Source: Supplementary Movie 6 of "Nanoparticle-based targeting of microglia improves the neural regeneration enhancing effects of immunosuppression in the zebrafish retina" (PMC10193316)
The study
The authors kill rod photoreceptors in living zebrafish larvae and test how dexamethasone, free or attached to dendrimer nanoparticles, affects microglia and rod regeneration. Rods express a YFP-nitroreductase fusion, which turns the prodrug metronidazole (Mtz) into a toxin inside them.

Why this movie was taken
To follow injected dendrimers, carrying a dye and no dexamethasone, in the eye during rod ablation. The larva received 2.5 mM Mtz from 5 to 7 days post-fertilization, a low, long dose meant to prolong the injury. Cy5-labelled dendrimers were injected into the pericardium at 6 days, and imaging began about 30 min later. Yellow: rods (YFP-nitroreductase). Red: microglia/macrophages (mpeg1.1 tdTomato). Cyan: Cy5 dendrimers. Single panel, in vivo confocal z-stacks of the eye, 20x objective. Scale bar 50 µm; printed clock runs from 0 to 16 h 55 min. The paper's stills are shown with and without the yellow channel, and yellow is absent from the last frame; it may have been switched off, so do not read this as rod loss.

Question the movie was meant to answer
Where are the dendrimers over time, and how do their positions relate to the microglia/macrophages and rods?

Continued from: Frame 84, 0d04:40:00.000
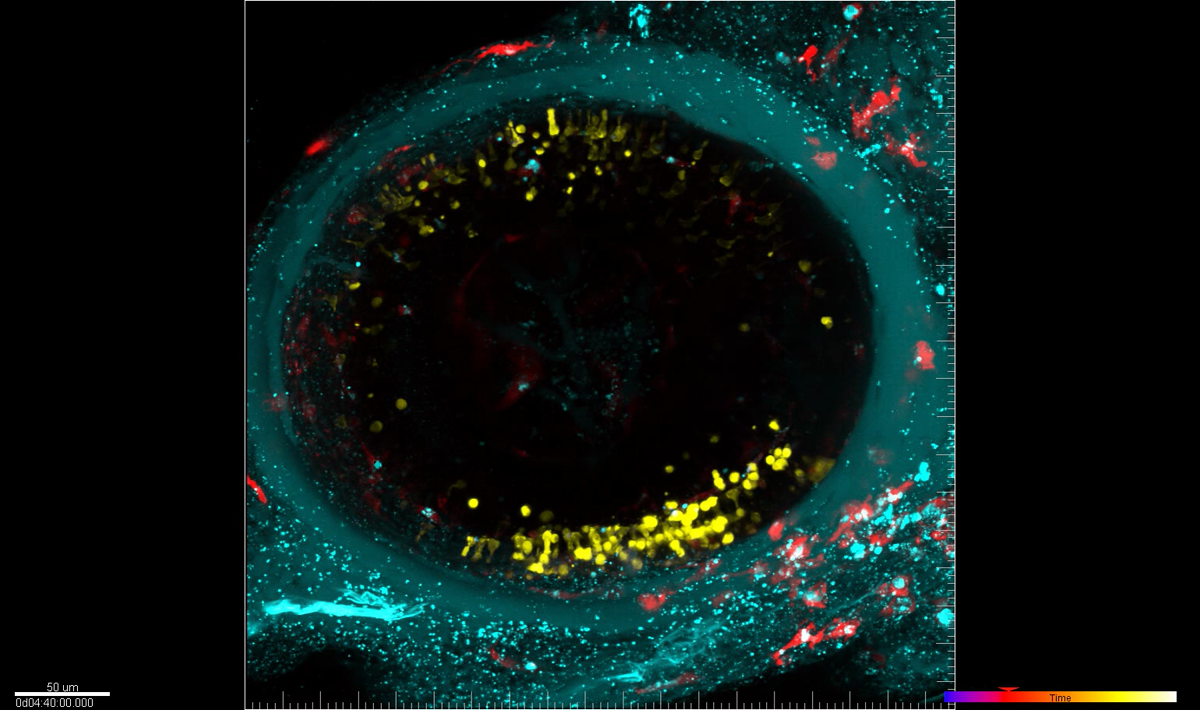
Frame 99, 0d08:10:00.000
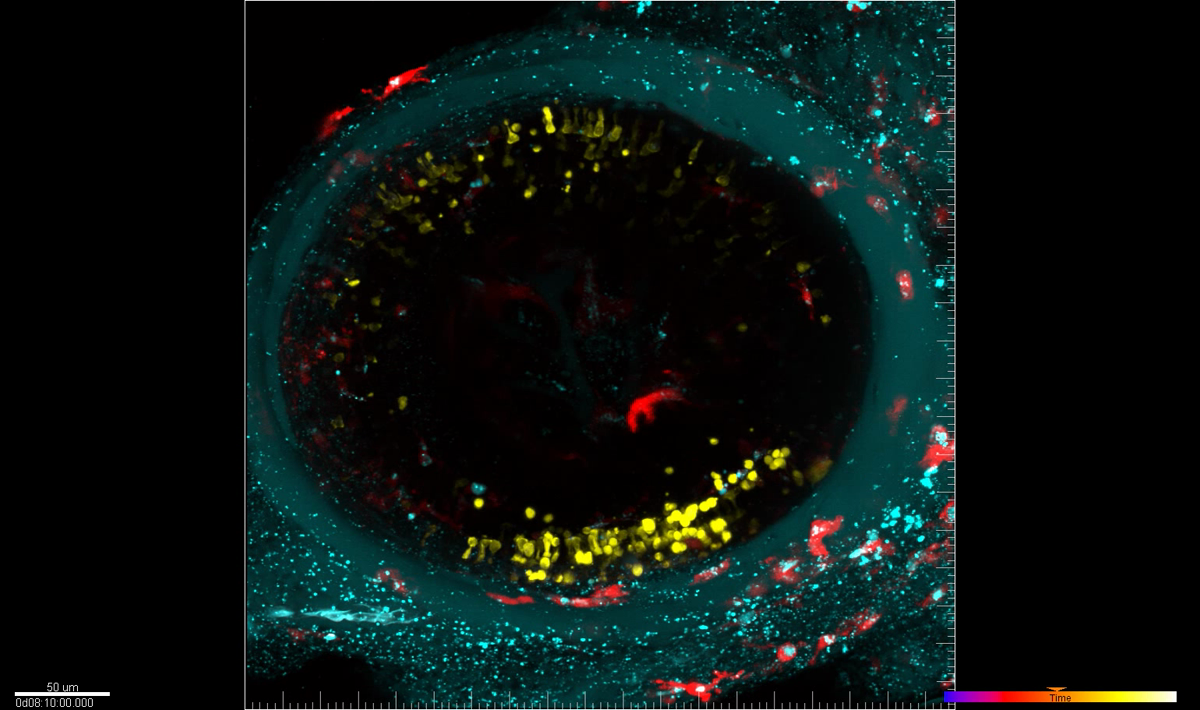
Periocular macrophages have switched from crowding to patrol, and several now line the eye margin. Near the rod patch the remaining cluster breaks into separate, Cy5-speckled cells, and one stretched cell beneath the rods lengthens, or is joined by others, into a thin chain. Rounded cells change position along the rim between images, without a visible crossing.

The strand farther along the eye keeps shrinking and dimming with few macrophages beside it. Their uptake is therefore unlikely to be the main cause of strand loss; passive clearance, bleaching or a depth shift fits better.

Inside the retina, small Cy5 puncta linger between rods of the dense patch, and a faint tdTomato-positive body stays among them throughout, probably a microglia. The Cy5 cluster opposite has shifted nearly 30 µm, and another moves about 20 µm between 7 h 35 min and 8 h 10 min until it abuts an isolated YFP body near the patch; mobile cells probably carry them. Rods in most of the patch hold, but the end nearest the eye margin loses about a quarter of its YFP-positive area. Rod death may be advancing there, although blurring of the outermost rods suggests a depth shift contributes.

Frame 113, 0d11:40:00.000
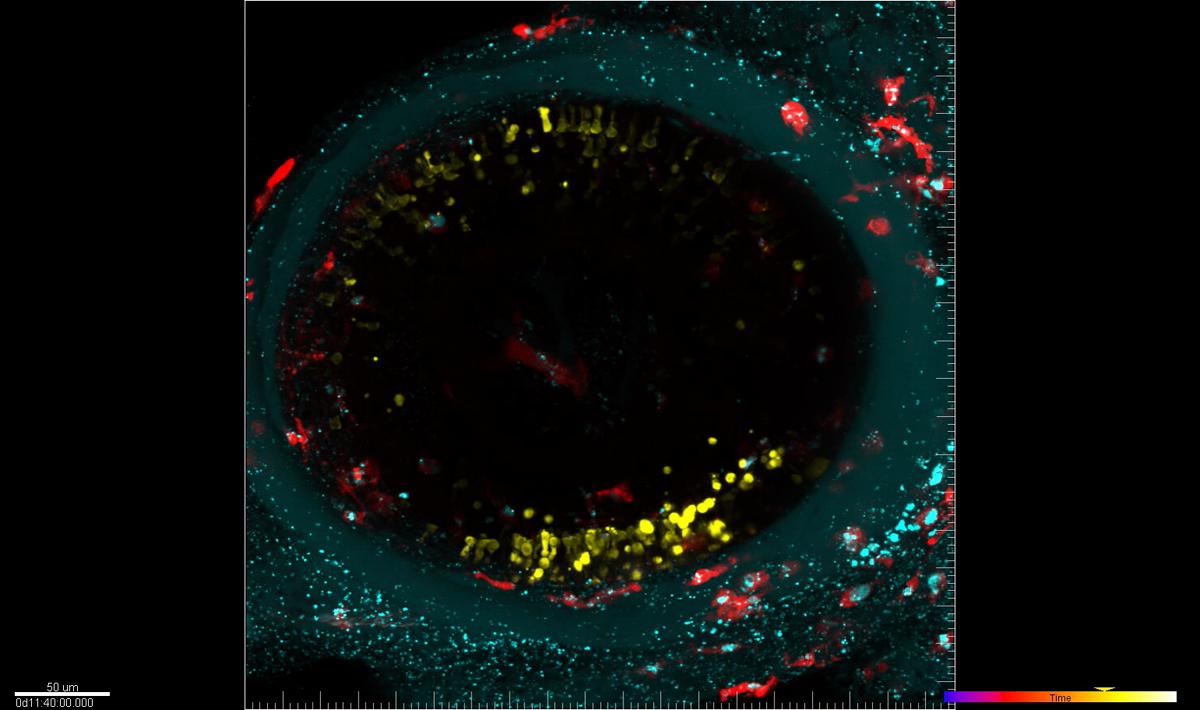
A phagocyte appears to approach the dense rod patch. A tdTomato-positive cell behind the lens reshapes and, if the successive bodies are the same cell, steps toward the patch until by 11 h it lies along its lens side, elongated by the end. It could be a vitreal macrophage or microglia drawn by dying rods, but projection cannot show whether it lies at the depth of the rods.

Elsewhere in the retina, tdTomato-positive cells with Cy5 become clearer near the margin among sparse rods, probably microglia that have taken up dendrimer. A small Cy5-bearing body also persists just inside the margin from about 10 h 30 min, though no macrophage is seen crossing. Beside the patch, an isolated YFP body fades almost completely while neighbouring bodies persist, consistent with clearance. The Cy5 cluster that had abutted it moves on to the patch's end by 9 h 20 min and stays there. The dense patch loses about a quarter of its YFP-positive area, now along its whole length, while many rods remain.

Periocular macrophages patrol rapidly, then gather as large, Cy5-speckled, branched and rounded cells on the side away from the patch. The fibrous strand almost disappears.

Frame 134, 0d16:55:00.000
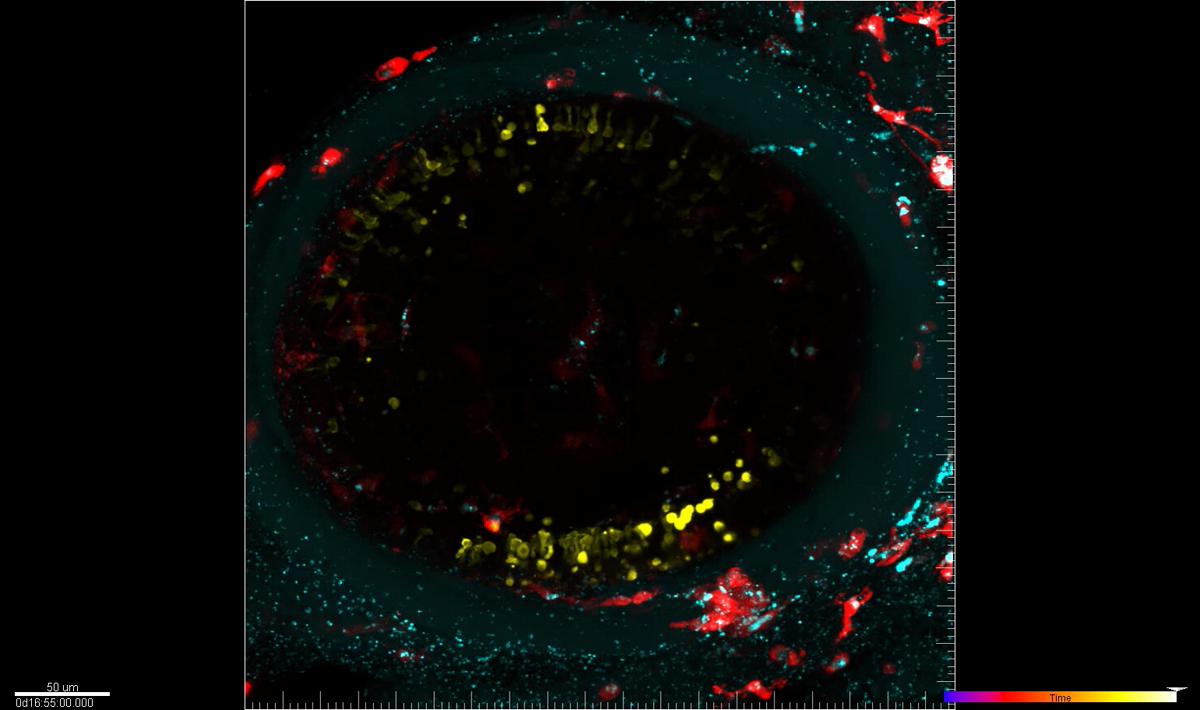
A phagocyte appears to have travelled to the dying rods and taken some debris. The elongated tdTomato-positive cell on the patch's lens side brightens at 12 h 15 min, is represented only by a slender, dim cell at 12 h 50 min, lies farther along by 13 h 25 min, points into the patch by 14 h and lies among the rods from about 14 h 35 min. At 16 h 20 min a YFP body lies within its outline, and by the end a similar one lies within the cell about 20 µm away, so it most likely carries engulfed rod material. A faint tdTomato-positive body elsewhere in the patch stays put throughout, perhaps a settled microglia.

Outside the patch, the Cy5-packed macrophage group holds its site for about five hours. Neighbours disperse or join it while it becomes a rosette, then sends out protrusions, suggesting retained cargo rather than brief contact.

Many Cy5-bearing spots near sparse rods and the retinal margin fade or leave, but a cluster at the patch's end remains for hours before moving off, so retinal dendrimer is sparse rather than always fleeting. The dense patch loses about a third of its YFP-positive area, and its bright bodies fall from about 42 to 25. The settled tdTomato-positive cell shows no matching steady fall, so dimming or depth shift is unlikely to explain all of this loss.

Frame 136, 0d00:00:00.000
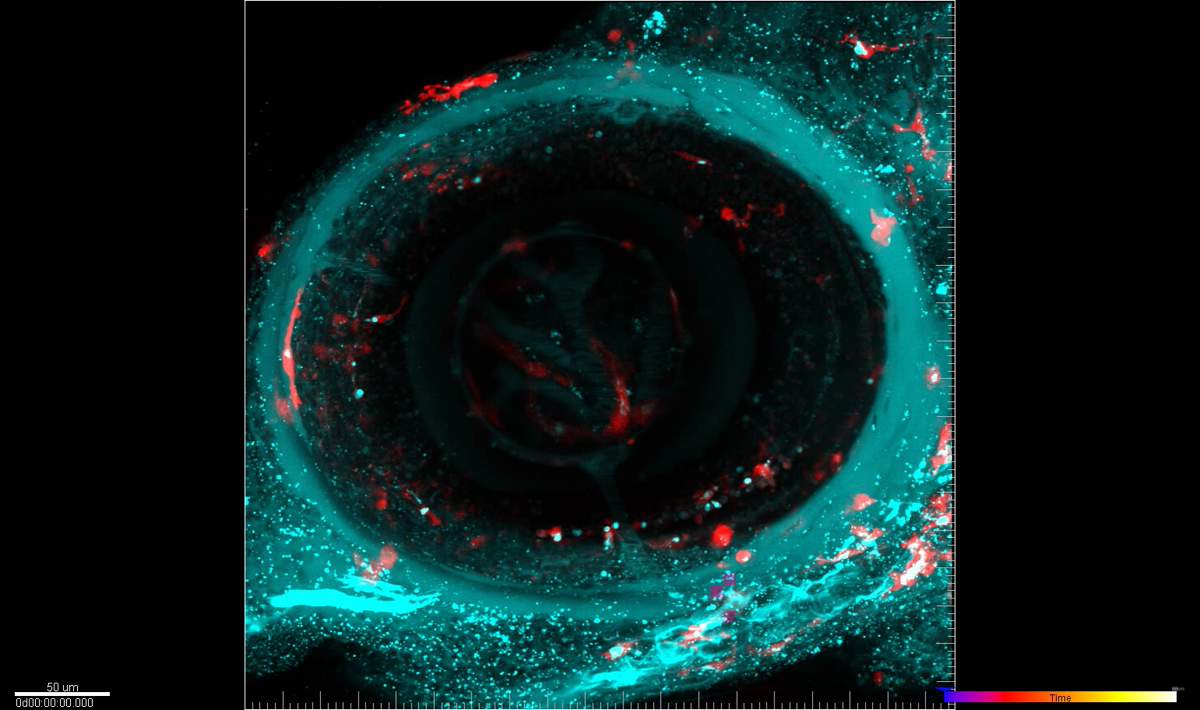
The movie restarts at time zero with YFP switched off, so the rods have not vanished, and structures they masked become visible. Cy5 faintly fills a ring around the lens, branches behind it and a stem running to the rim near the former rod patch. These are probably hyaloid and other ocular vessels, which supports delivery by the circulation; the hyaloid vein leaves the zebrafish eye through the optic fissure (PMC4406013), so the stem also fits a ventral patch. Many tdTomato-positive cells behind the lens lie along these branches, so they are probably vessel-associated macrophages.

At the rod patch, a chain of rounded and small tdTomato-positive bodies is already present about half an hour after injection, several overlapping Cy5, so phagocytes and some dendrimer had reached these rods before imaging began. Some faint round outlines could be YFP bleed-through.

By about 17 hours, the vessel pattern is gone and the diffuse rim signal is weak, consistent with loose dendrimer clearing, perhaps with some bleaching, while Cy5 spots persist in or beside periocular macrophages.

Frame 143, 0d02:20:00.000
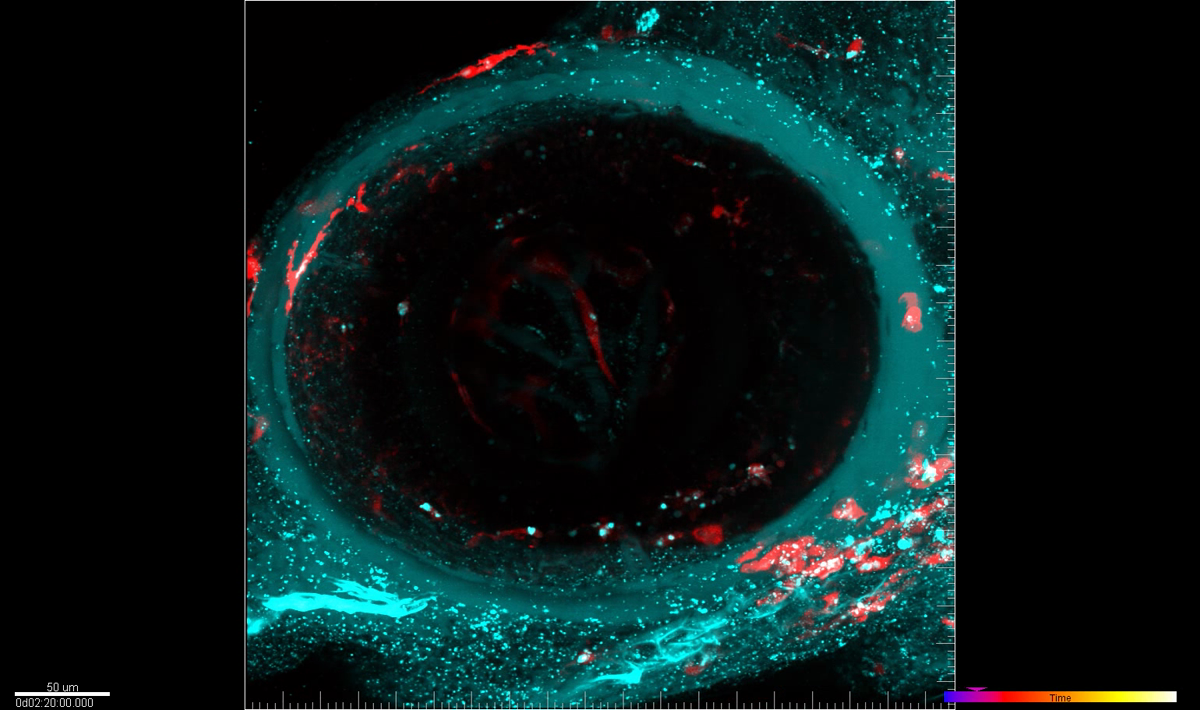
With YFP off, two phagocyte populations separate by behaviour: resident-like cells hold their places at the rods while periocular macrophages travel. A compact tdTomato-positive cell at the edge of the rod patch rounds, lengthens into lobes and rounds again with little Cy5, and a Cy5-bearing cell farther along barely moves, as expected of microglia settled at injury. The row of Cy5 spots there also largely persists, so early retinal dendrimer is held for hours, although rod bleed-through could explain some faint outlines.

Outside, macrophages gather gradually, then a dense front reaches the eye margin between 1 h 45 min and 2 h 20 min. Its leading part carries fewer Cy5 spots than the cells behind, so arrival probably does not depend on heavy loading.

Behind the lens, a macrophage lengthens along a probable hyaloid branch and carries a Cy5 spot, consistent with perivascular uptake. The vessel ring and stem fade while some branches remain, through clearance or a depth shift. Diffuse Cy5 still drops sharply at the retina, suggesting that a barrier limits entry.

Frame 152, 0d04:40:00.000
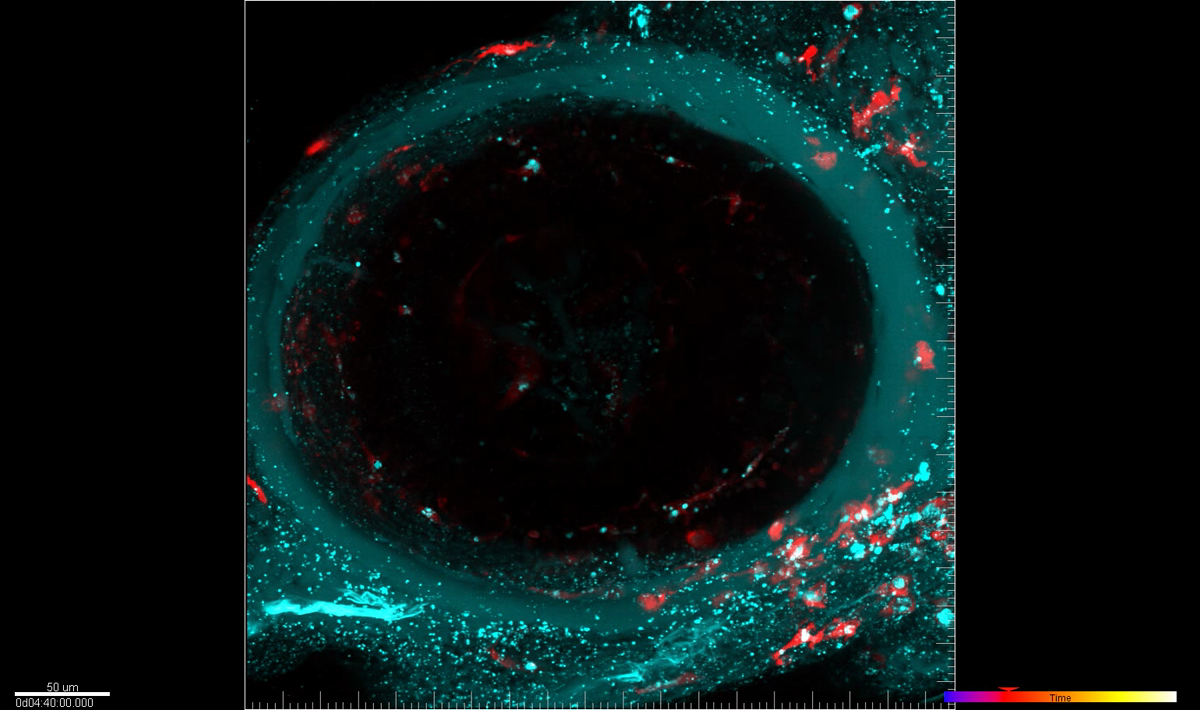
Microglia at the rod patch remodel in place while periocular macrophages crowd and disperse outside, as in the earlier replay. The compact tdTomato-positive cell keeps its post at the patch edge for the full 2 h 20 min, rounded and nearly free of Cy5, so staying at the injury does not require visible dendrimer loading. Farther along, a compact Cy5-overlapping body gives way to a slender, speckled line following the retinal layer. If it is one cell, a microglia probably extended processes along the rods, carrying dendrimer in vesicles. The Cy5 spots along the patch fall to about half, from roughly 25 to 13, as several shrink, merge, vanish or leave focus.

Opposite the patch, the retinal Cy5 cluster seen from 3 h 30 min may be the looser group present earlier nearby, moved and gathered, rather than new entry.

Behind the lens, macrophages branch along the probable hyaloid vessels, then mostly dim by 4 h 40 min. The vessels fade too, leaving Cy5 puncta, consistent with dendrimer leaving the blood, though a depth shift could contribute.

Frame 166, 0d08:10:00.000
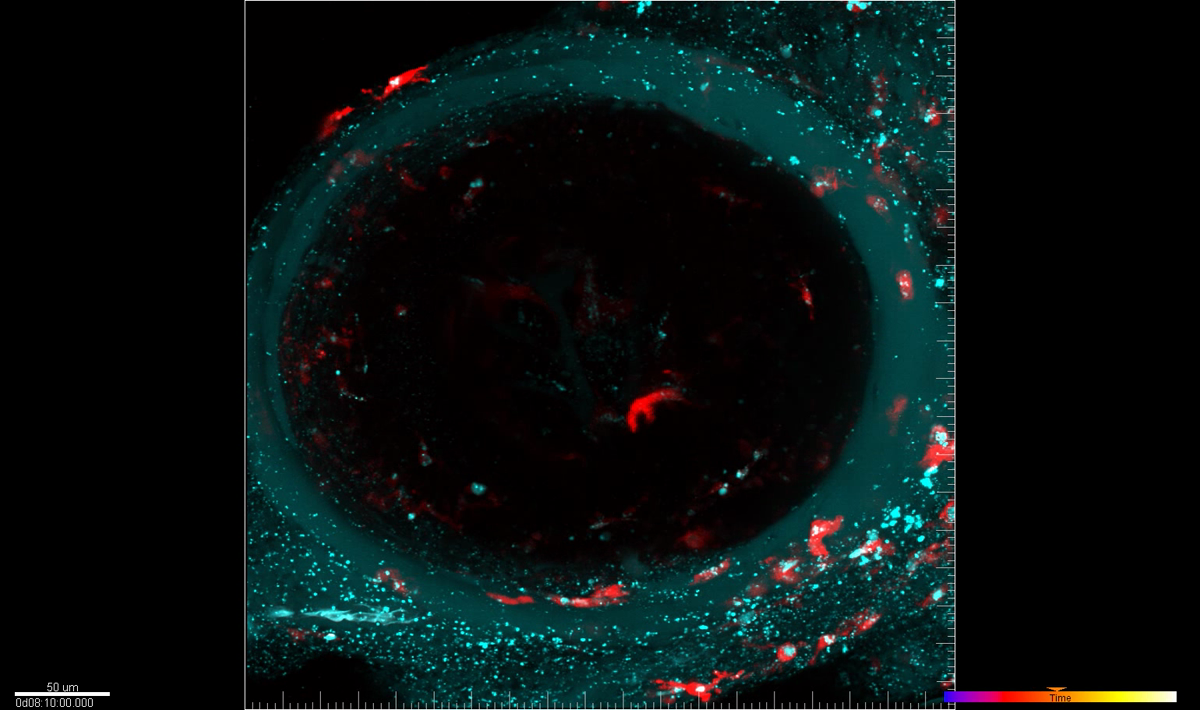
Microglia at the rod patch are drawing in processes and concentrating their dendrimer cargo, while periocular macrophages patrol. Along the retinal layer, the slender speckled line gains a long, thin tdTomato-positive process by 6 h 25 min. By 7 h its Cy5 spots are fewer and larger, and by 8 h 10 min only a few remain with weak tdTomato. If this is one cell, it probably retracted and merged vesicles, though departure or a depth shift would look similar. The compact, Cy5-poor cell nearby stays put throughout.

An elongated macrophage flattens against the eye margin at 6 h 25 min, then disappears; a slender cell lies just inside by 7 h 35 min. This could be a crossing, but their identities cannot be secured.

Behind the lens, dim vessel-associated macrophages give way to a bright, Cy5-poor cell that stretches into an arc. A probable hyaloid trunk stands out again, so the earlier vessel fading was partly a depth shift rather than dendrimer leaving the blood.

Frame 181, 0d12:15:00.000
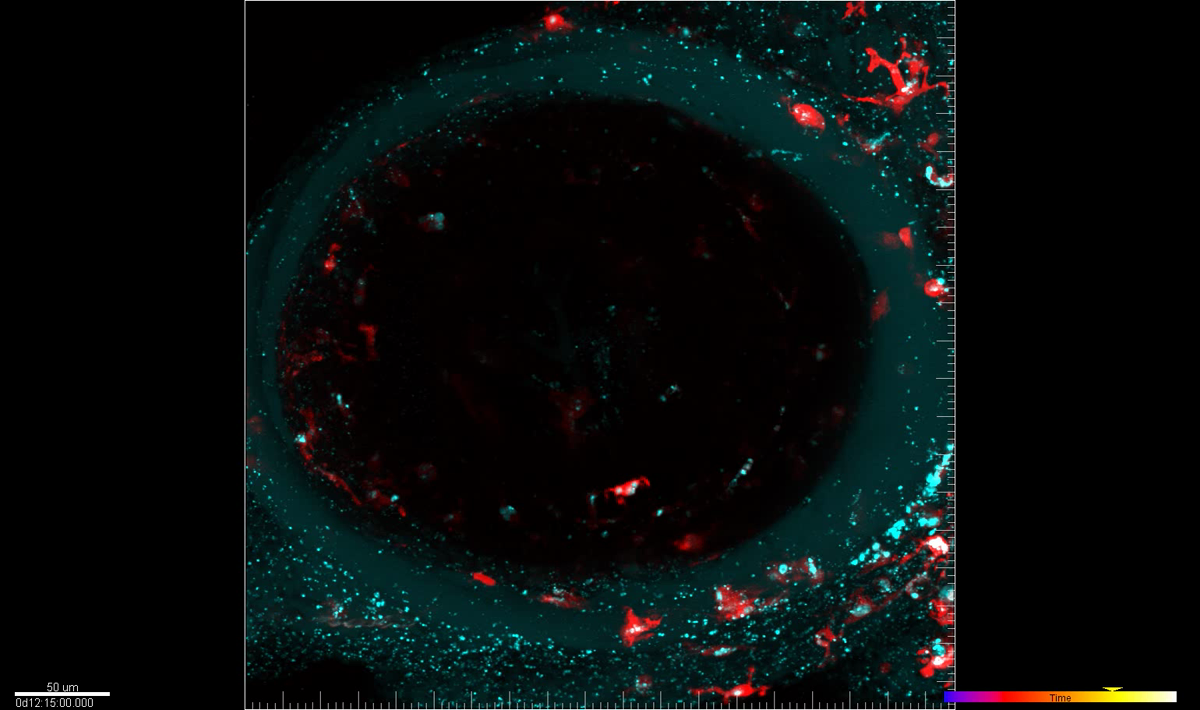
A phagocyte behind the lens appears to travel to the dying rods and show dendrimer on the way. The Cy5-poor, arc-shaped cell dims, then sharpens into a branched cell carrying Cy5 spots by 9 h 55 min. It reaches the patch's lens side by about 11 h 40 min and overlaps Cy5 strongly at the end. If this is one cell, it covered about 45 µm in four hours, probably leaving a hyaloid vessel for signals from dying rods and taking up dendrimer locally, although the spots may only have come into focus. Microglial precursors follow hyaloid vessels into the eye in younger embryos (PMC8651297), so such a route is plausible.

A Cy5 cluster with little tdTomato also moves about 20 µm through the retina, reaches the patch's end by 9 h 20 min and stays, perhaps inside a weakly labelled or unlabelled cell.

The compact cell at the patch edge never leaves. Farther along, the speckled process stretches out again at 8 h 45 min before shortening, so the earlier retraction was one reversible cycle; its Cy5 cluster persists, as expected for stored cargo.

The slender cell just inside the margin remains for over two hours, then fades. Outside, macrophages keep regrouping while the fibrous strand nearly disappears.

